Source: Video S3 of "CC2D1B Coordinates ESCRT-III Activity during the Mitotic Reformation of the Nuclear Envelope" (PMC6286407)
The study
The authors study CC2D1B, a protein that binds components of the ESCRT-III membrane-remodelling machinery, in cultured human cells, and ask whether it has a part in rebuilding the nuclear envelope after mitosis.

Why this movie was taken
It is part of the description of where CC2D1B is in living, dividing cells. The cells are HCT116 (human) in which the CC2D1B gene was deleted by CRISPR/Cas9 and which stably express GFP-CC2D1B in its place, together with mCherry-Lap2β (residues 244-454), a nuclear envelope marker. GFP-CC2D1B is taken to be green and mCherry-Lap2β red to orange; the colours are not stated in the caption. DNA is not labelled. One panel, two channels overlaid, no siRNA treatment mentioned. Spinning disk confocal time-lapse, 100x objective, one image every 15 s; 33 frames, so about 8 min if every image is kept. No clock is printed in the frames shown and no scale is given for the movie.

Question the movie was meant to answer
Where is GFP-CC2D1B as the cell divides, how does this compare with the nuclear envelope marker, and does it change over time?

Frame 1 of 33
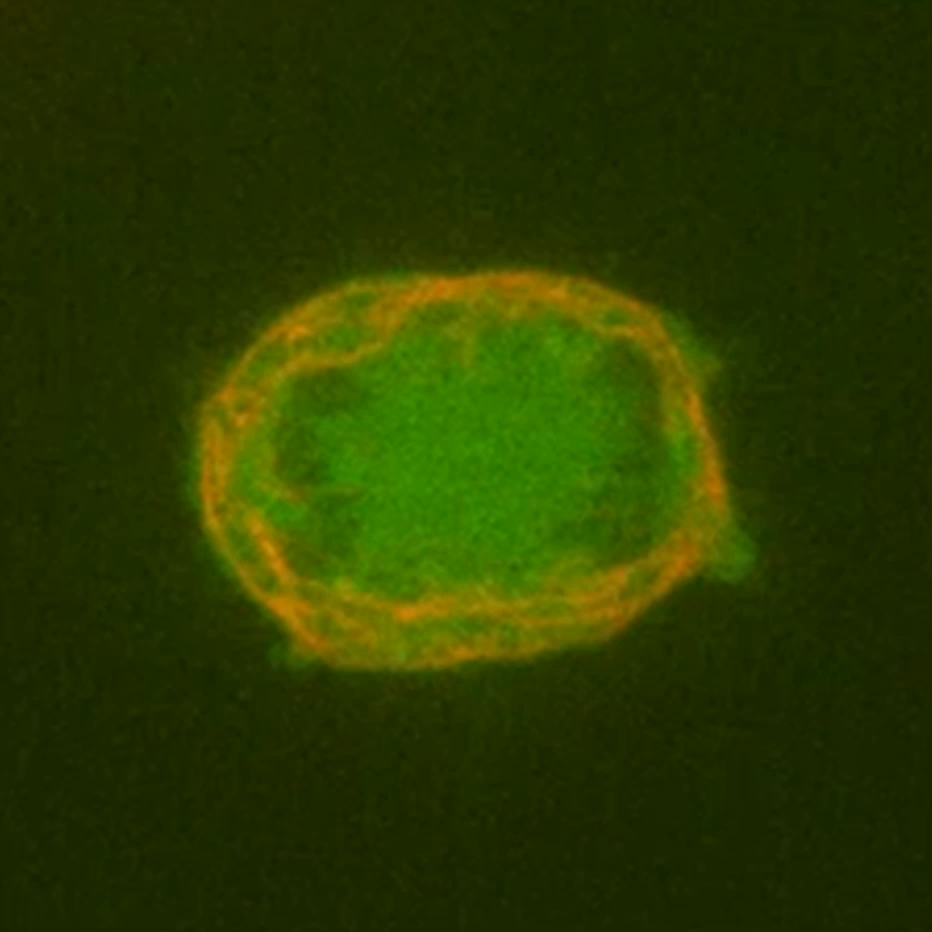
This human HCT116 cell is dividing by open mitosis: its nuclear envelope has been dismantled, and inner nuclear membrane proteins such as Lap2β have been absorbed into the endoplasmic reticulum (ER). From other work, ER membranes spread over the chromosomes in late anaphase, and ESCRT-III filaments, built largely of CHMP subunits, seal the remaining holes where spindle microtubules pass through, with VPS4 remodelling them. CC2D1B binds ESCRT-III components, so the movie asks whether it reaches the re-forming envelope, and when relative to the membrane. GFP-CC2D1B here replaces the deleted endogenous protein.

The cell is probably in mid to late anaphase. Two shadows in the GFP-CC2D1B signal, facing each other near opposite ends of the cell, are most likely the separated chromatid sets, inferred because DNA is unlabelled and dense chromatin excludes soluble protein. mCherry-Lap2β lies in layered ER sheets around the cell periphery and is largely kept out of the spindle region; no continuous rim encloses either chromatin mass. GFP-CC2D1B is diffuse, filling the cytoplasm and the space between the chromatid sets, with no clear enrichment on chromatin. The cell is slightly elongated without a cleavage furrow, and small GFP-containing, Lap2β-poor blebs near its ends suggest cortical contractility, common in anaphase.

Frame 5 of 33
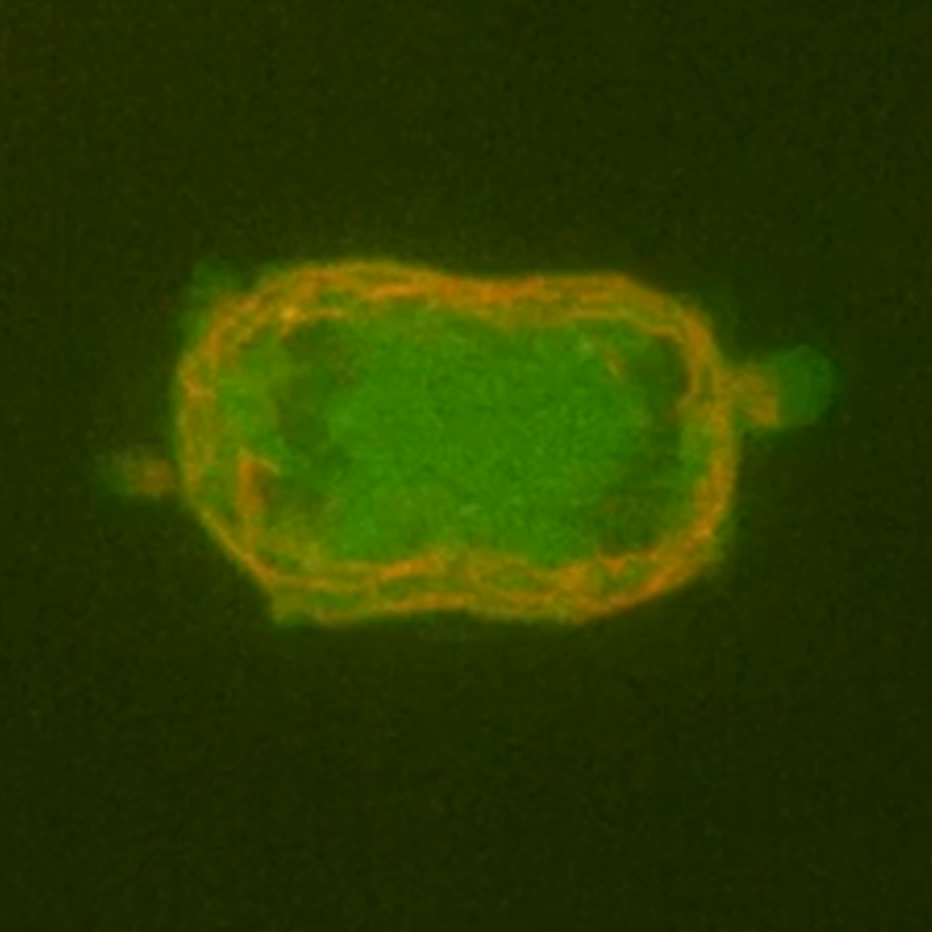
The cell moves from anaphase into early cytokinesis over this minute. Its equator narrows on both sides, leaving a shallow furrow by frame 5, while the cell lengthens slightly. The ingression is probably driven by actomyosin that RhoA activates between the chromatid sets. The polar cortex blebs at the same time: one bleb swells from one end between frames 3 and 4, and another appears at the opposite end by frame 5. These probably vent pressure as the equator contracts. Lap2β-bearing ER enters their bases, while GFP-CC2D1B fills the tip of the larger one, as a soluble protein would.

Lap2β membrane is also starting to engage chromatin. On the pole-facing side of one presumed chromatid set, a sheet shortens into a bright segment that hooks around the chromatin edge, probably through Lap2β and similar proteins binding chromatin. Coverage remains patchy. GFP-CC2D1B is still diffuse, with no enrichment at this contact, so membrane attachment appears to begin before any visible CC2D1B recruitment.

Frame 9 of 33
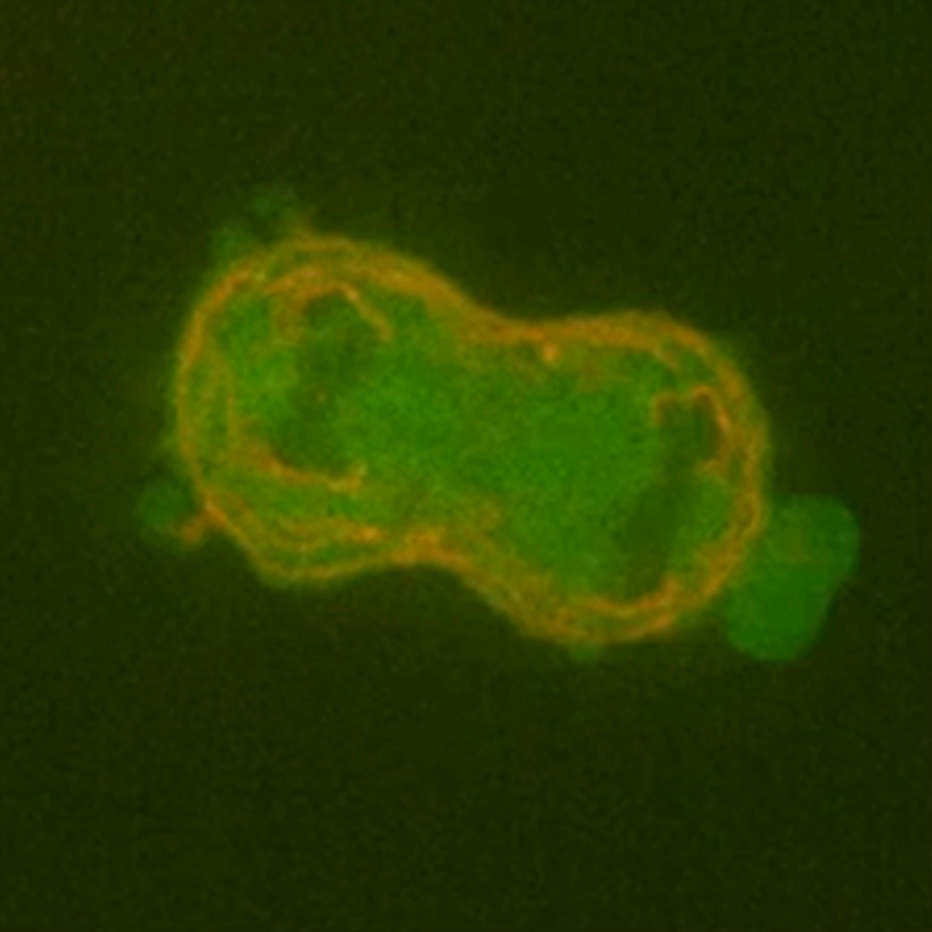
ER membrane now wraps the outer edges of both chromatid sets, the first stage of nuclear envelope assembly. At one set, Lap2β lines the pole-facing side of one end and by frame 8 joins over the tip with a short strand already on its midzone-facing side; a thin arc also cups this set's other end by frames 8-9. At the other set, Lap2β arcs grip both ends from frame 7. The middle of each plate stays largely bare on both faces. From other work, dense spindle microtubules delay membrane there, which probably explains the edge-first pattern and leaves the gaps that ESCRT-III would later help seal.

GFP-CC2D1B remains diffuse and excluded from chromatin, and forms no rim along the new Lap2β arcs. A lone faint spot near one arc tip in frames 7-8 is gone by frame 9 and no brighter than stray cytoplasmic spots. Contact with Lap2β membrane is therefore not enough to concentrate CC2D1B visibly.

The furrow deepens steadily, narrowing the equator by about a fifth since frame 5. One polar bleb retracts as a much larger one bursts out nearby between frames 8 and 9, filled with GFP-CC2D1B but almost free of Lap2β: cytosol floods in before ER, supporting a mostly soluble CC2D1B pool.

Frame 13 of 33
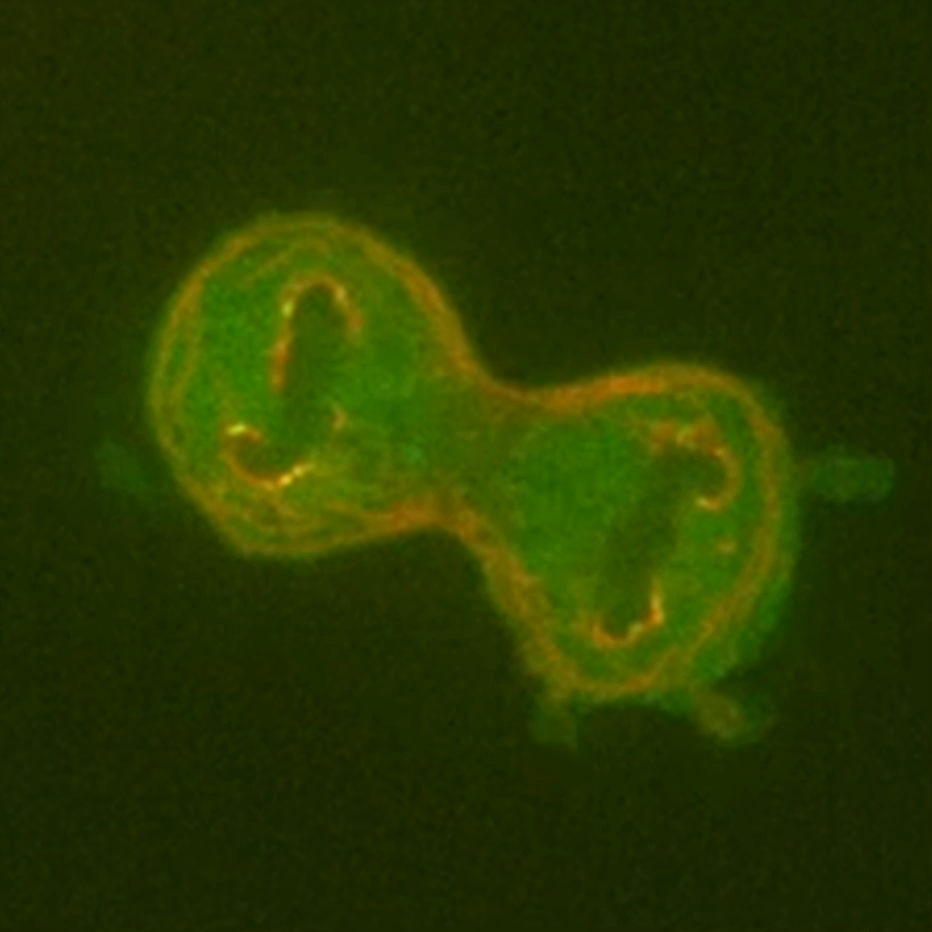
GFP-CC2D1B now appears to reach the re-forming nuclear envelope. From frame 12, small puncta carrying both markers stand out along the Lap2β arcs, clearest around the ends of one chromatid set and weaker on its sister. Their added GFP relative to neighbouring membrane suggests local recruitment, probably where ESCRT-III begins assembling at holes, although ESCRT-III itself is unlabelled and brighter membrane could contribute. Most CC2D1B remains cytoplasmic. Because Lap2β arcs formed earlier, membrane arrives first and CC2D1B follows.

Lap2β membrane also tightens and brightens on the chromatin. On the first set it extends along much of the pole-facing side, leaving a gap near the middle, while much of the midzone-facing side is open; the sister's plate is still bare centrally on both faces. Spindle microtubules probably still occupy these gaps.

The furrow ingresses substantially, giving two rounded lobes joined by a broad neck. The large polar bleb shrinks sharply between frames 11 and 12, probably as an actomyosin cortex rebuilds beneath its membrane.

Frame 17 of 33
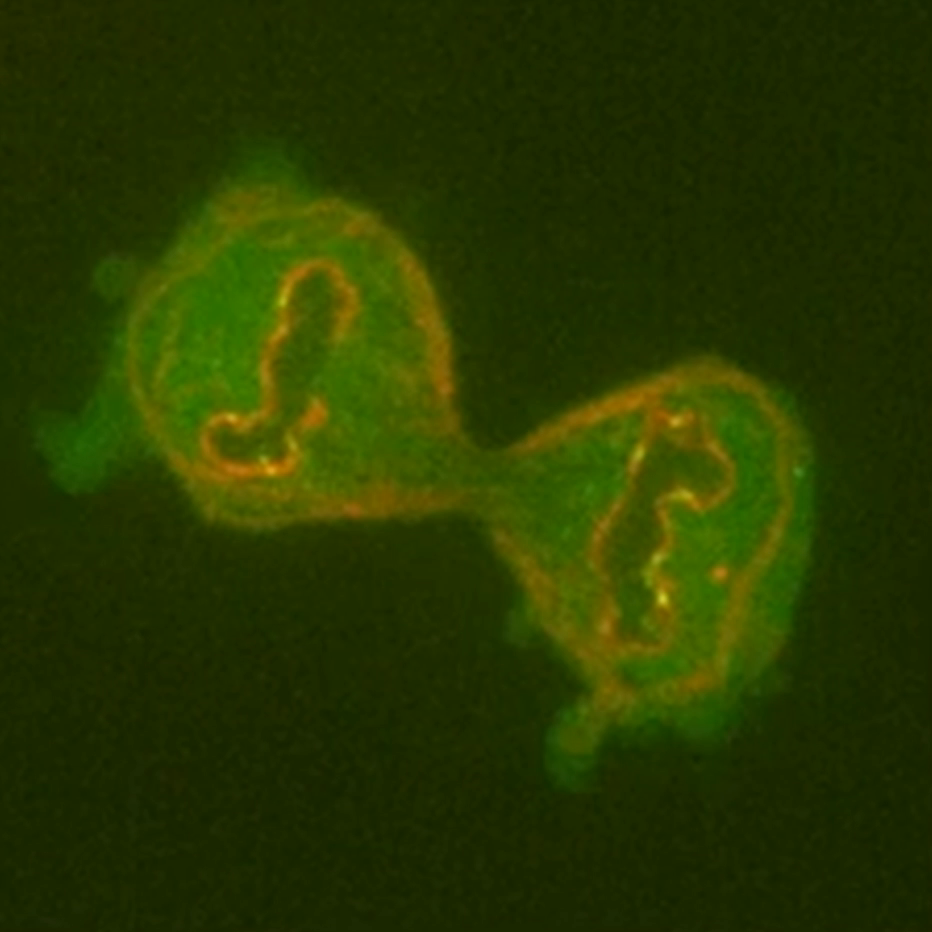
Membrane is closing the central gaps of both nuclear envelopes, and CC2D1B concentrates in spots while this happens. On the first chromatid set, Lap2β arcs advance toward each other along the pole-facing side and meet by frame 16, with a GFP-CC2D1B-rich spot at that junction. This spot and its neighbours are dimmer in frame 17, but one frame cannot separate release from a small change of plane. The midzone-facing side remains partly open. The sister catches up quickly: Lap2β spreads along both previously bare faces over frames 14-17, leaving an almost continuous rim, and its puncta become prominent, mostly on the pole-facing side.

The match in place and time strengthens the case for local recruitment, probably to holes where ESCRT-III acts as spindle microtubules are cleared, though neither is labelled. Some puncta lie away from visible gaps, perhaps at holes too small to resolve. CC2D1B stays mainly cytoplasmic and excluded from chromatin.

The furrow meanwhile narrows the neck to about a fifth of the cell's width, with no visible CC2D1B accumulation there.

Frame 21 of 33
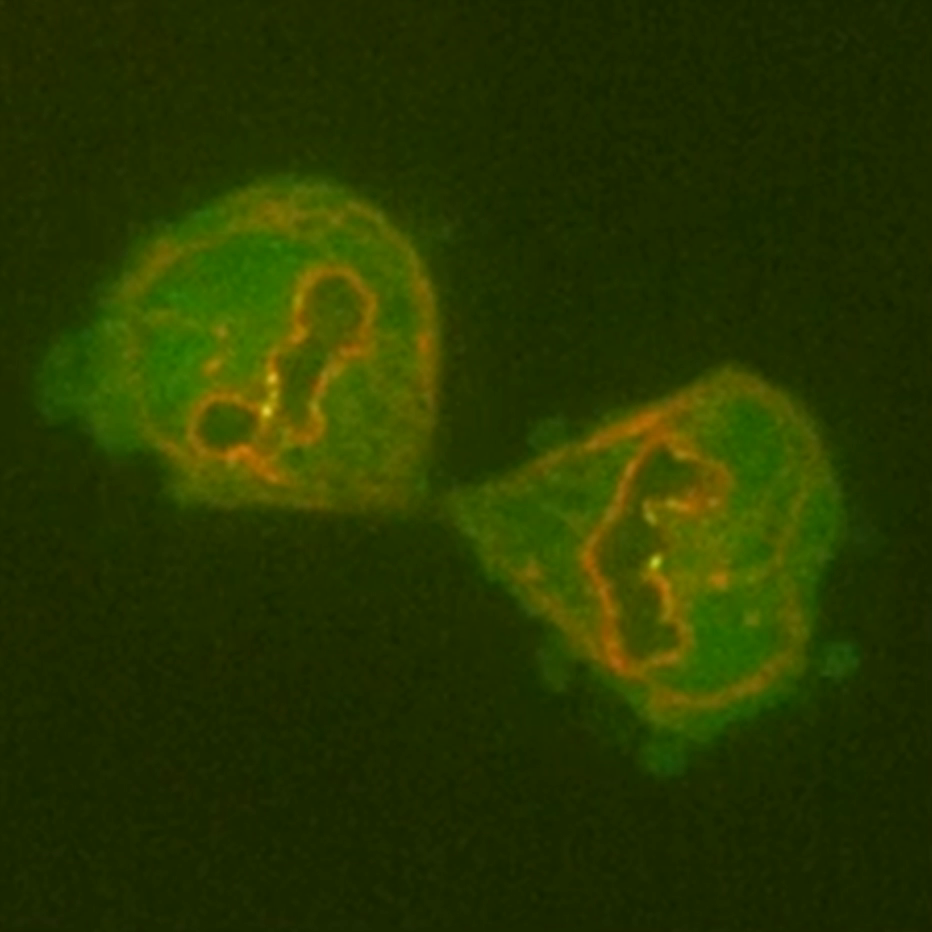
The nuclear envelopes are nearing visible closure, and CC2D1B is narrowing to a few sites. On the first nucleus, several GFP-CC2D1B puncta dot the rim in frame 18, as bright as before the dip in frame 17, and Lap2β closes the midzone-facing gap by frame 20. Most puncta then fade, while a cluster brightens through frames 19-21 near the pole-facing junction, where a small lobe rounds off from the main body. Membrane met there in frame 16, so CC2D1B stays for over a minute after the rim looks joined, probably at holes too small to see. The lobe may still connect outside this plane.

The sister's midzone-facing rim is smooth and nearly free of puncta. Its pole-facing foci dwindle to two groups flanking an indentation. The Lap2β line across it, thin but traceable in frame 19, gives way to diffuse Lap2β haze by frame 21. Membrane tilting into the plane could cause this, and so could a remaining hole; the foci would suit the second, perhaps where microtubules still pass.

GFP-CC2D1B remains excluded from both nuclei. The intercellular bridge becomes almost undetectable without visible CC2D1B enrichment. It has probably thinned or left focus, since abscission usually comes much later.

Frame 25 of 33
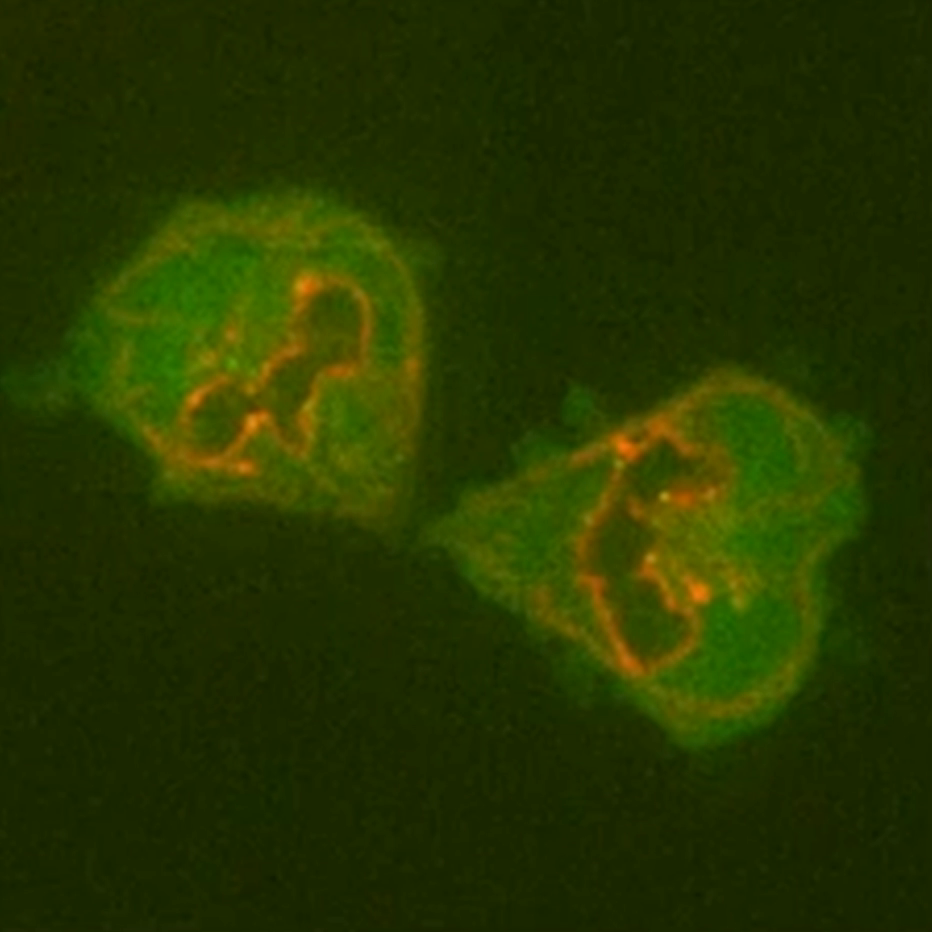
CC2D1B leaves the first nucleus's envelope almost completely, while the sister keeps a weaker set of foci. On the first nucleus, the GFP-CC2D1B cluster beside the small lobe fades abruptly between frames 21 and 22, and bright puncta do not return to its now largely continuous Lap2β rim. Release after sealing could look like this, though a focus shift could contribute. It need not mean that ESCRT-III has been disassembled: the same study reports that CC2D1B leaves the envelope about 5 min before the ESCRT-III subunit CHMP4B. By frame 25 the lobe lies against the main body, apparently joined by a narrow neck, favouring one lobed nucleus over a separate micronucleus.

On the sister, the strongest focus loses about half its contrast between frames 21 and 22, but small puncta still flank the pole-facing indentation through frame 25. Diffuse Lap2β fills the indentation without a sharp rim, so slower closure and a tilted membrane remain possible. A punctum on its smooth midzone-facing rim flares in frame 23 and is gone by frame 24, so recruitment can be brief even without a visible gap.

GFP-CC2D1B remains largely excluded from both nuclei.

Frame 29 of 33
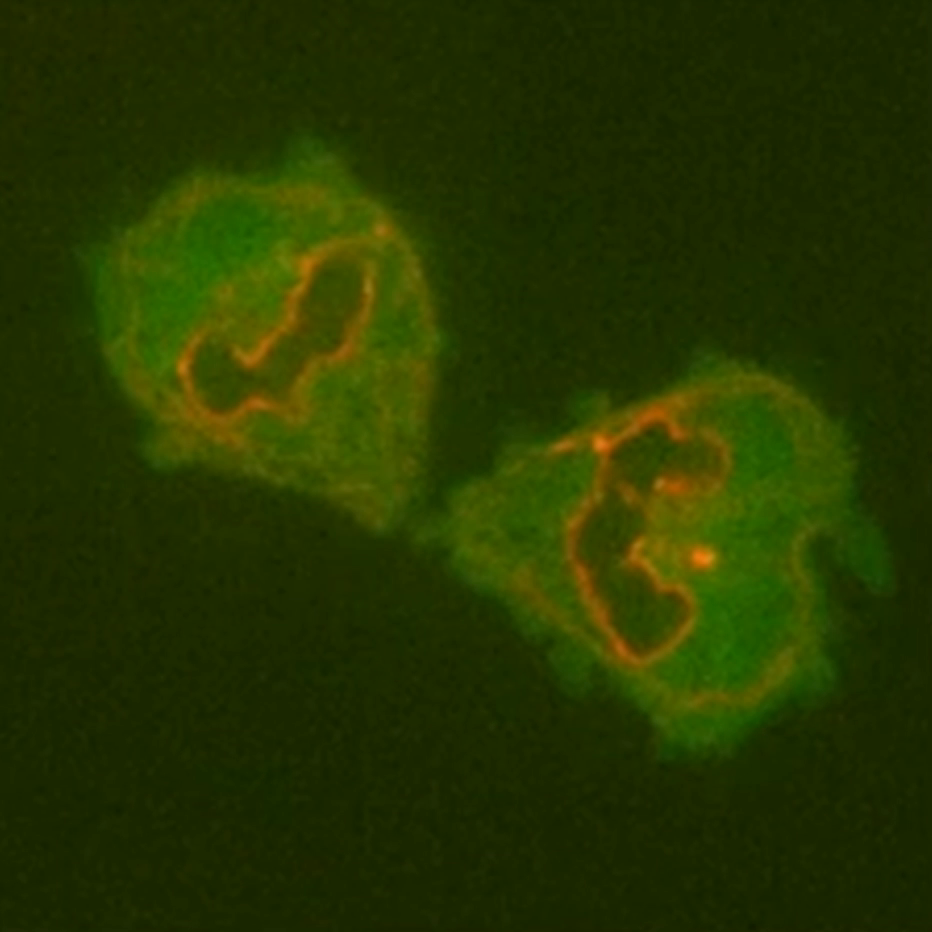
The last CC2D1B sites are emptying as both daughters finish their envelopes. The sister holds several small GFP-CC2D1B puncta through frame 26; from frame 27 only one is left, at one edge of the pole-facing indentation, and it dims to a weak remnant by frame 29. Lap2β is still diffuse deep in the indentation, so complete sealing cannot be confirmed. A bright Lap2β body lies against the rim there in frames 25-27 and stands clear of it by frames 28-29. Similar bodies were already loose in the cytoplasm on this side of the nucleus from about frame 16, so it is more likely compact ER touching the rim than membrane shed from the envelope, though a connection outside this plane is possible.

The first nucleus's rim stays nearly free of puncta, apart from a spot beside it in frame 26 that is gone in the next frame. Its narrow neck broadens until lobe and body share one continuous Lap2β outline, strengthening the case for a single nucleus. Chromatin relaxation or membrane growth could drive this, though rotation may contribute.

CC2D1B stays low inside both nuclei, so its release is probably into the cytoplasm. A faint link between the daughters in frame 29 could be the bridge back in focus or a surface protrusion.

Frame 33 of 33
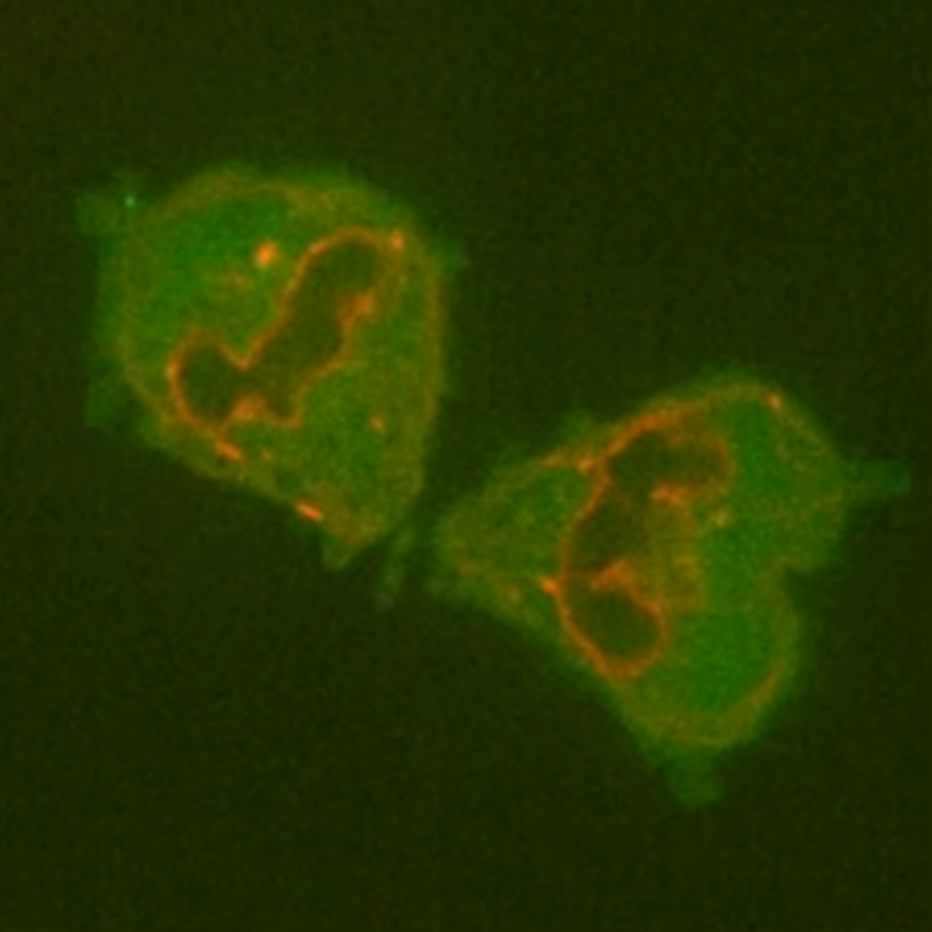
The CC2D1B episode at the envelope is over, leaving both daughters with largely continuous Lap2β rims and GFP-CC2D1B back in the cytoplasm. No bright CC2D1B puncta return to either rim; the weak spot at the sister's indentation is detectable to frame 31 and gone in frames 32-33. GFP-CC2D1B stays low inside both nuclei. Across the movie, then, membrane attaches first, CC2D1B gathers transiently as gaps close, and then leaves, consistent with a role alongside ESCRT-III, though neither function nor full sealing is tested here.

Lap2β membrane is still moving near the nuclei. A bright body touches the first nucleus's pole-facing rim in frame 30 and a similar one stands clear of it by frames 32-33, while the sister's fades or leaves focus. Smaller bodies and strands lay on this side of the first nucleus before frame 30, so these too are probably compact ER or envelope folds that brush the rim; they lack matching CC2D1B enrichment. Lap2β folds persist in the sister's indentation, and its nucleus stays lobed.

A GFP-containing, Lap2β-poor rod now hangs in the gap between the daughters, running along their facing edges rather than joining them. It looks like a surface protrusion, and the bridge's state remains unresolved.

